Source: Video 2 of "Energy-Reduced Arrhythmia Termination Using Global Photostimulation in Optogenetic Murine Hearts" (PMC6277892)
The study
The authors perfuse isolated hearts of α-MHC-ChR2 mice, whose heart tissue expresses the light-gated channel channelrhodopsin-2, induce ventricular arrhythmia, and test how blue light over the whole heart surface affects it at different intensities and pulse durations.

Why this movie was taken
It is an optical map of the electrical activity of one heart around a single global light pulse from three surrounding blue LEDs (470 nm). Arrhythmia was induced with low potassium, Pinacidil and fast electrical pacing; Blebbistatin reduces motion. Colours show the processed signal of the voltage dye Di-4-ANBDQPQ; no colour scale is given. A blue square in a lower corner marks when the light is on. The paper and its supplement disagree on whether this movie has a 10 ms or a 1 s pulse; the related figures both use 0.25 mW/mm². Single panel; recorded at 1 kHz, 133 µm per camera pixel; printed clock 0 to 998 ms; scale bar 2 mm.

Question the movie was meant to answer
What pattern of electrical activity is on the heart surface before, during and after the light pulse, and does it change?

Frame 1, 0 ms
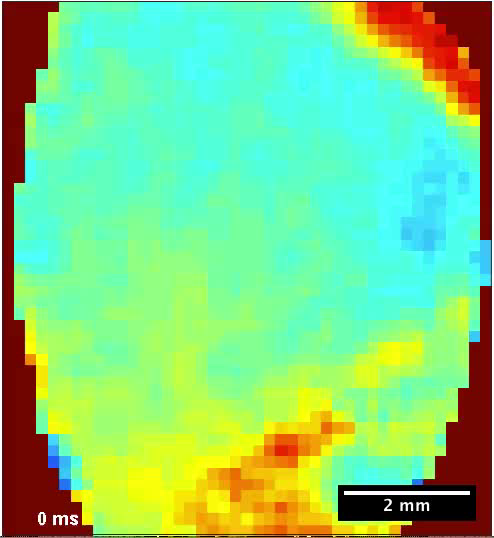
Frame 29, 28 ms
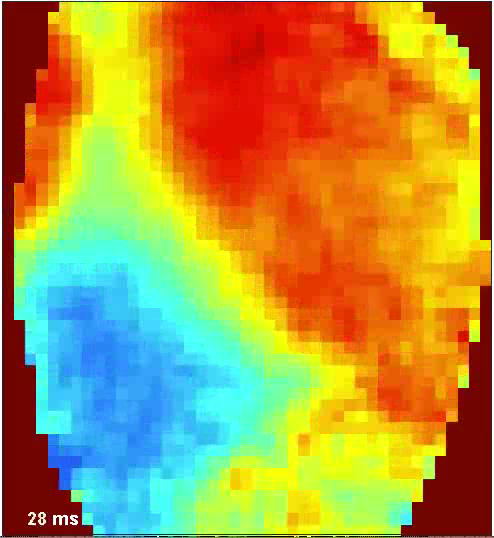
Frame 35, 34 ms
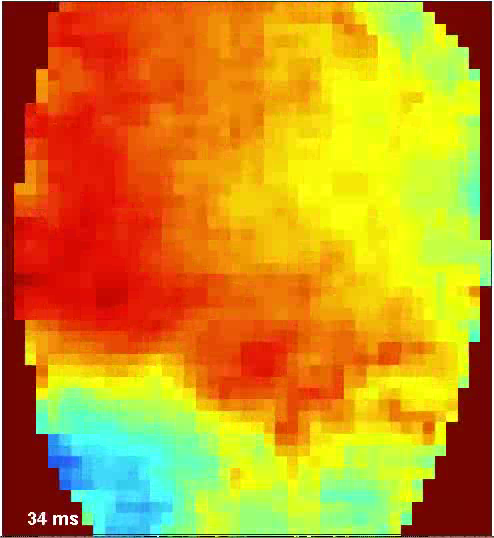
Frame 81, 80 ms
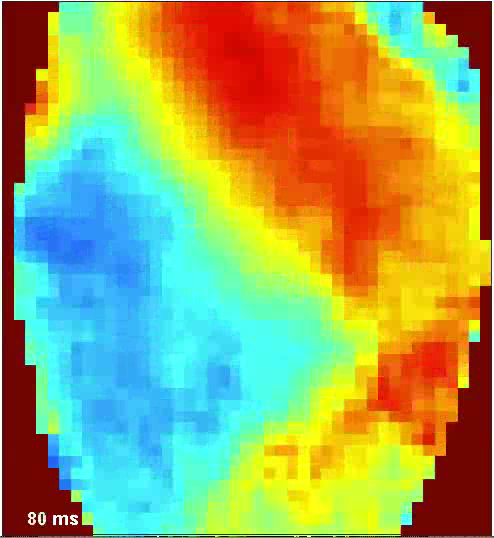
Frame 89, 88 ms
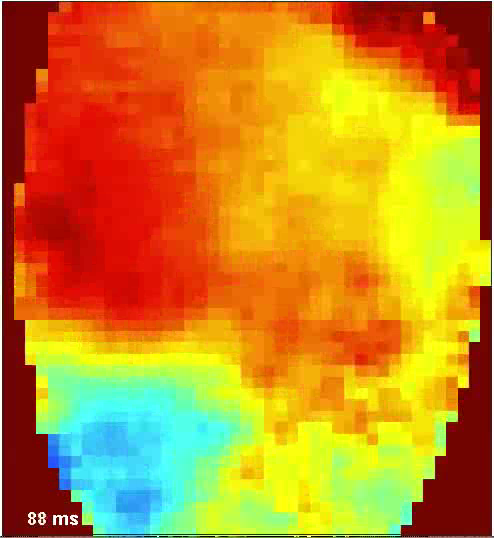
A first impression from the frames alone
One oblique apical boundary appears in four different states, so the block may be anchored to a fixed structure or partly optical. Seen: an oblique line in nearly the same place is the patchy depolarised band at 0 and 56 ms, the edge where fronts break up at about 28–34, 134–142 and 304–312 ms, the sharp low edge at 370–372 ms as light goes off, and the border of the raised baseline at 998 ms. Purely functional refractoriness has no obvious reason to match a light-off edge and a resting baseline step. Inference: it may be a groove, a coronary vessel, a change of wall thickness or curvature, or the edge of LED illumination. A structural gradient could fix the site of functional block. Alternatively the pixels may mix signal from layers activated at different times, making conduction look weaker than it is. Full firing at 430–434 ms and 936–938 ms argues against dead scar.

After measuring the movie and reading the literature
Apical line is mostly a light-correction artefact
A slanting line near the tip of this mouse heart looks like a boundary in tissue, but in this recording it mainly marks where the dye signal is noisy and the blue light left a residue, while the electrical wave turns about half a millimetre or more beyond it.

What could not be tested comes first: there is no raw fluorescence, blue-light map or plain picture of the heart, so why the apex gives a poor signal stays open. One test also came out against a general claim. In Video_3, probably the same heart, the low-amplitude line lies only about 0.35 mm from that movie's own edge, and conduction shows no slow step there. The separation of block and optical edge is therefore claimed for this movie only.

The first reader saw one oblique apical line in four states. Two, the light-off edge and the resting step, share one border. Raised diastole follows it roughly. Front break-up does not.

Defining the zone without the pulse, 893 of 900 raised-rest blocks and 935 of 943 noisy blocks reach their lowest value of the record at the pulse; 410 of 4205 and 359 of 4081 blocks outside do. The resting map follows the noise map at r=0.96. Leaving the pulse out, offsets of 21.5 and 11.0 units remain, so noise or other causes give about a third of the step. In Video_3 the zone stands 11-12 units above the rest of the ventricle in two light-on intervals and 28 after light-off. A fixed resting depolarisation would not do this, though a small offset remains.

The authors normalise each pixel and subtract an average blue-light difference, and Fig. S1 shows the crosstalk. I infer that leftover light in low-signal pixels sets their zero too low, so normal rest looks raised. That mechanism is not directly tested.

The arrhythmic wave crosses the edge at an unchanged rate in 6 of 6 cycles: 4.8-5.4 ms/mm outside, 4.9-5.7 at it. It slows deeper, to 14.0-20.7 ms/mm at 0.70-0.98 mm. A same-sign phase singularity is present in all 28 frames of each cycle, with median depth 0.55-0.72 mm. This is probably a real reentry core inside the noisy zone. Optical mixing there is possible, as second-harmonic content rises on the line, and 65 of 292 singularity points have the opposite sign.

Anchoring is not shown: two episodes, probably one heart, lines about 0.6 mm apart, opposite mean rotation.

All six figures and the supplement were opened. Fig. 5 shows this movie but skips 368-378 ms and marks no edge. The nearest paper opened, PMC10729946, reports blue-light baseline crosstalk in a closely matching setup. What is left is a data note: the residue has a regional border. The reader's optical suspicion is mostly right; one structure behind all four states is not supported.

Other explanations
R1 A structural line fixing both block and optical edge: about 12%. For: both lie in the same apical zone, roughly parallel, in 2 of 2 episodes; in Video_3 they are about 0.35 mm apart. Against: unchanged conduction across the edge in 6 of 6 cycles here; low-amplitude lines of the two episodes about 0.6 mm apart vertically; opposite mean rotation; zone fires at 430 and 938 ms. 
R2 Truly depolarised apex at rest: about 3%. For: a small offset remains in Video_3 with light on (11-12) and here with the pulse left out (about 10). Against: Video_3 offset more than doubles after light-off. 
R3 Real light-evoked electrical boundary at 370-378 ms: about 5%. For: tissue carries ChR2, and Video_3's offset also changes with light. Against: the dip goes below later rest and occurs at other rims. 
R4 Optical mixing as main cause of the low-amplitude core: about 20%. For: second-harmonic ratio rises there; noisy zone. Against: same-sign singularity in every frame of 6 of 6 cycles. 
R5 LED shadow versus weak dye as the source of the residue: not separable without raw images. 
R6 Noise-driven min-max offset alone: explains about a third of the step, not the minimum being at the pulse in 893 of 900 blocks.

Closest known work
Nearest: PMC10729946 (opened, passages): closely matching three-LED setup, dye, filters and camera; reports that blue-light crosstalk raises the fluorescence baseline and re-normalises for it. Same artefact class. Left as new here: only that, in this file, the residue has a sharp regional border and leaves a false resting step; a data note, not biology. 
PMC6277892 (source, opened): same data; states crosstalk and its correction, not its spatial residue. 
PMC6416196 (opened, passages): review; light pulses can shift baseline despite filtering. 
PMC10567935 (opened, passages): crosstalk review. 
PMC13723642 (opened, passages): mapping guide, refers out for normalisation. 
PMC8787046 (opened, passages): same group, ECG based, no match. 
PMC7840178 and PMC6319787 (abstracts only): modelled spiral drift under light; modelled rotors near fibrosis.

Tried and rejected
Standard jet decoding (mean error 31) replaced by a fitted map (median 9). Steepest-rise timing of the 936 ms beat too coarse at 2 ms. Automatic light-marker detection in Video_3 failed; read by eye. Video_3 maps during light have low amplitude at right, not used. Video_3 edge finder failed in 2 of 12 columns. Testing pulse dips against random quiet frames inside the pulse-minimum area (1229 of 1241 blocks) is circular and not used as proof; the zone was redefined by rest or noise. My earlier Video_3 offsets, 10 and 45, used an area chosen by its own raised rest; replaced by 11-12 and 28 in the zone taken from this movie.

